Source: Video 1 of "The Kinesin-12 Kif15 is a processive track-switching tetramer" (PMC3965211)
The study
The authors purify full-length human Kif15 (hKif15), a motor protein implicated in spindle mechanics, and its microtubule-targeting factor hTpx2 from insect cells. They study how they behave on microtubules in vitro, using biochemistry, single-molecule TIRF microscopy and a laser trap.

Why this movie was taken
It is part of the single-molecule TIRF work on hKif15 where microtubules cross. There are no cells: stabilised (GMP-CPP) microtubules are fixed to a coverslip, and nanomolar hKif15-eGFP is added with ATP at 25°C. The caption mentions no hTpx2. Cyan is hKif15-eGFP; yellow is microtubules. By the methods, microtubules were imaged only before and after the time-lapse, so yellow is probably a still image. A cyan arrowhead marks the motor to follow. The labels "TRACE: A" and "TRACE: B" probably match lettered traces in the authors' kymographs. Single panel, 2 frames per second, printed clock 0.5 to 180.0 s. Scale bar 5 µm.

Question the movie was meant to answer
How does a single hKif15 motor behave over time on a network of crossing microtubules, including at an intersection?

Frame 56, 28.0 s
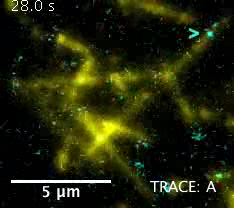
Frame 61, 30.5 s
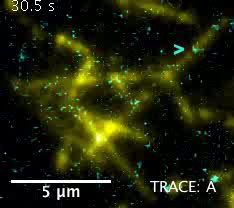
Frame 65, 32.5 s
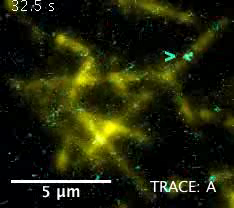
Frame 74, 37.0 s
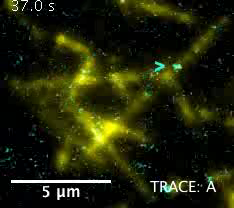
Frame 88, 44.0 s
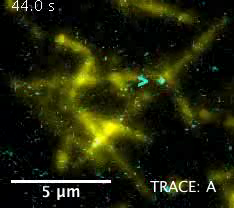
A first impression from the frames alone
One Kif15 run has two outcomes: straight passage at one intersection and a turn of about 70° at the next. Seen: the arrowheaded motor crosses the right-hand junction at about 40.5-44 s and stays on line. It enters the dense cluster by about 72-73 s, lingers in the notch until about 80 s, and leaves along the left arm at about 0.19 µm/s, close to its earlier average of about 0.16 µm/s. Inference: at least one microtubule contact is kept while another track is caught, and the second track supports a similar speed. The switch is the authors' marked event. What remains unexplained is why the same motor ignored one intersection and used the other. Angle, height order, local microtubule number, polarity or chance could decide. Overlap in the notch means a relay, with one motor lost and another starting, is not fully excluded.

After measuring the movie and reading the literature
One motor crosses one junction, turns at next
In this movie one human Kif15 motor went straight on at one microtubule junction and turned about 70 degrees onto another microtubule at the next, which is the pass-or-switch behaviour its authors already plotted, counted and modelled.

Kif15 is a four-headed motor that helps shape the mitotic spindle. The first reader noticed that the marked motor goes straight at one microtubule junction and turns at the next. What decides between the two cannot be tested here: the heads, the height of the filaments and their polarity are not visible. What can be checked is the path, and it holds up for this one motor.

The motor comes down the upper right microtubule and the diagonal at about 127-131 nm/s (the paper says 129). Its direction is the same before and after the right-hand junction, and it stays within about 50 nm of the line. Just past the junction it slows to about 50-70 nm/s, then recovers. It is as slow elsewhere on the diagonal, so the junction need not be the cause. The microtubule image is also dim there, so what lies at that point is not certain.

In the dense cluster the motor turns by 69°. Its signal is above the local background in all 18 frames of the turn, which makes a hand-over between two motors unlikely but, in compressed video, not impossible. It leaves at about 150-173 nm/s (paper 195). After about frame 176 I could not follow it without the authors' arrow.

The first reader called the two outcomes unexplained. The paper does explain them, as a model. Among 105 encounters about 37% passed and 20% switched. The authors propose that the spare pair of heads catches the crossing filament, and whichever pair lets go first decides the exit. One pass and one switch in a run is what such odds predict. The bridge itself is inferred.

I looked for other motors at these junctions. One unmarked spot comes down the diagonal to the same notch, and signal continues straight beyond it. But it fades exactly where the marked motor turned and ends on a standing spot, so I do not count it as a pass. In Video 2, one motor switches and later goes back through the same crossing on its new track. So both outcomes in one motor were seen in that movie too, one of the two opened. For myosin Va cargo on actin, filament height does shift the odds, so geometry may matter for Kif15.

The event is the subject of Figure 3A, the counts are Figure 3B and the mechanism is Figure 6B. All that is left over is the remark that this motor passed one junction first. The finding is real, ordinary and already in the paper.

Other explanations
1. Geometry biases the choice (about 25% as a contributor, compatible with the bridge model). For: it does so for myosin Va cargo on actin (PMC5461480). Against: only the ambiguous unmarked spot. Not measurable in a flat still image.
2. Relay of two motors at the notch, about 8%. For: the signal falls from about 2800 to 1850 on late B; compressed video. Against: signal in 18 of 18 frames; the drop also fits bleaching, which the authors show for other motors.
3. One curved microtubule joins diagonal and left arm, about 7%. For: the bright cluster hides individual filaments. Against: the authors draw two straight crossing filaments; the unmarked spot suggests a straight continuation, with its gap noted.
4. The first junction is not one continuous filament meeting another, about 15%. For: microtubule signal drops from 136 to 33 just beyond it, then recovers to 90, and the motor slows there. Against: the track is collinear within 1 px, and the authors treat it as one filament.

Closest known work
PMC3965211 (source, opened): same movie, same event, counts and mechanism. Left as new: only the remark that this one motor (1 of 1) showed both outcomes.
PMC5461480 (opened): myosin Va liposomes at 3D actin crossings, 62% straight and 33% turn, with height order changing the odds. Different motor, filament and many-motor cargo.
Ross et al. 2008 (kinesin-1 and dynein at crossings): not opened; the search did not return it; known here only as cited by the source.

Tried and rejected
Signal gap at the turn as a sign of relay: none, 18 of 18 frames. Bend at the first junction as a hidden switch: none. Slowing as a junction effect: rejected, as slow elsewhere. Unmarked spot as a clean pass at the notch: withdrawn, because of the gap and the standing spot. Moving-window speeds in checks: withdrawn as biased. First scale calibration: wrong by two, corrected. Searches for geometry-sorted Kif15 switching found nothing closer in open-access titles and abstracts.

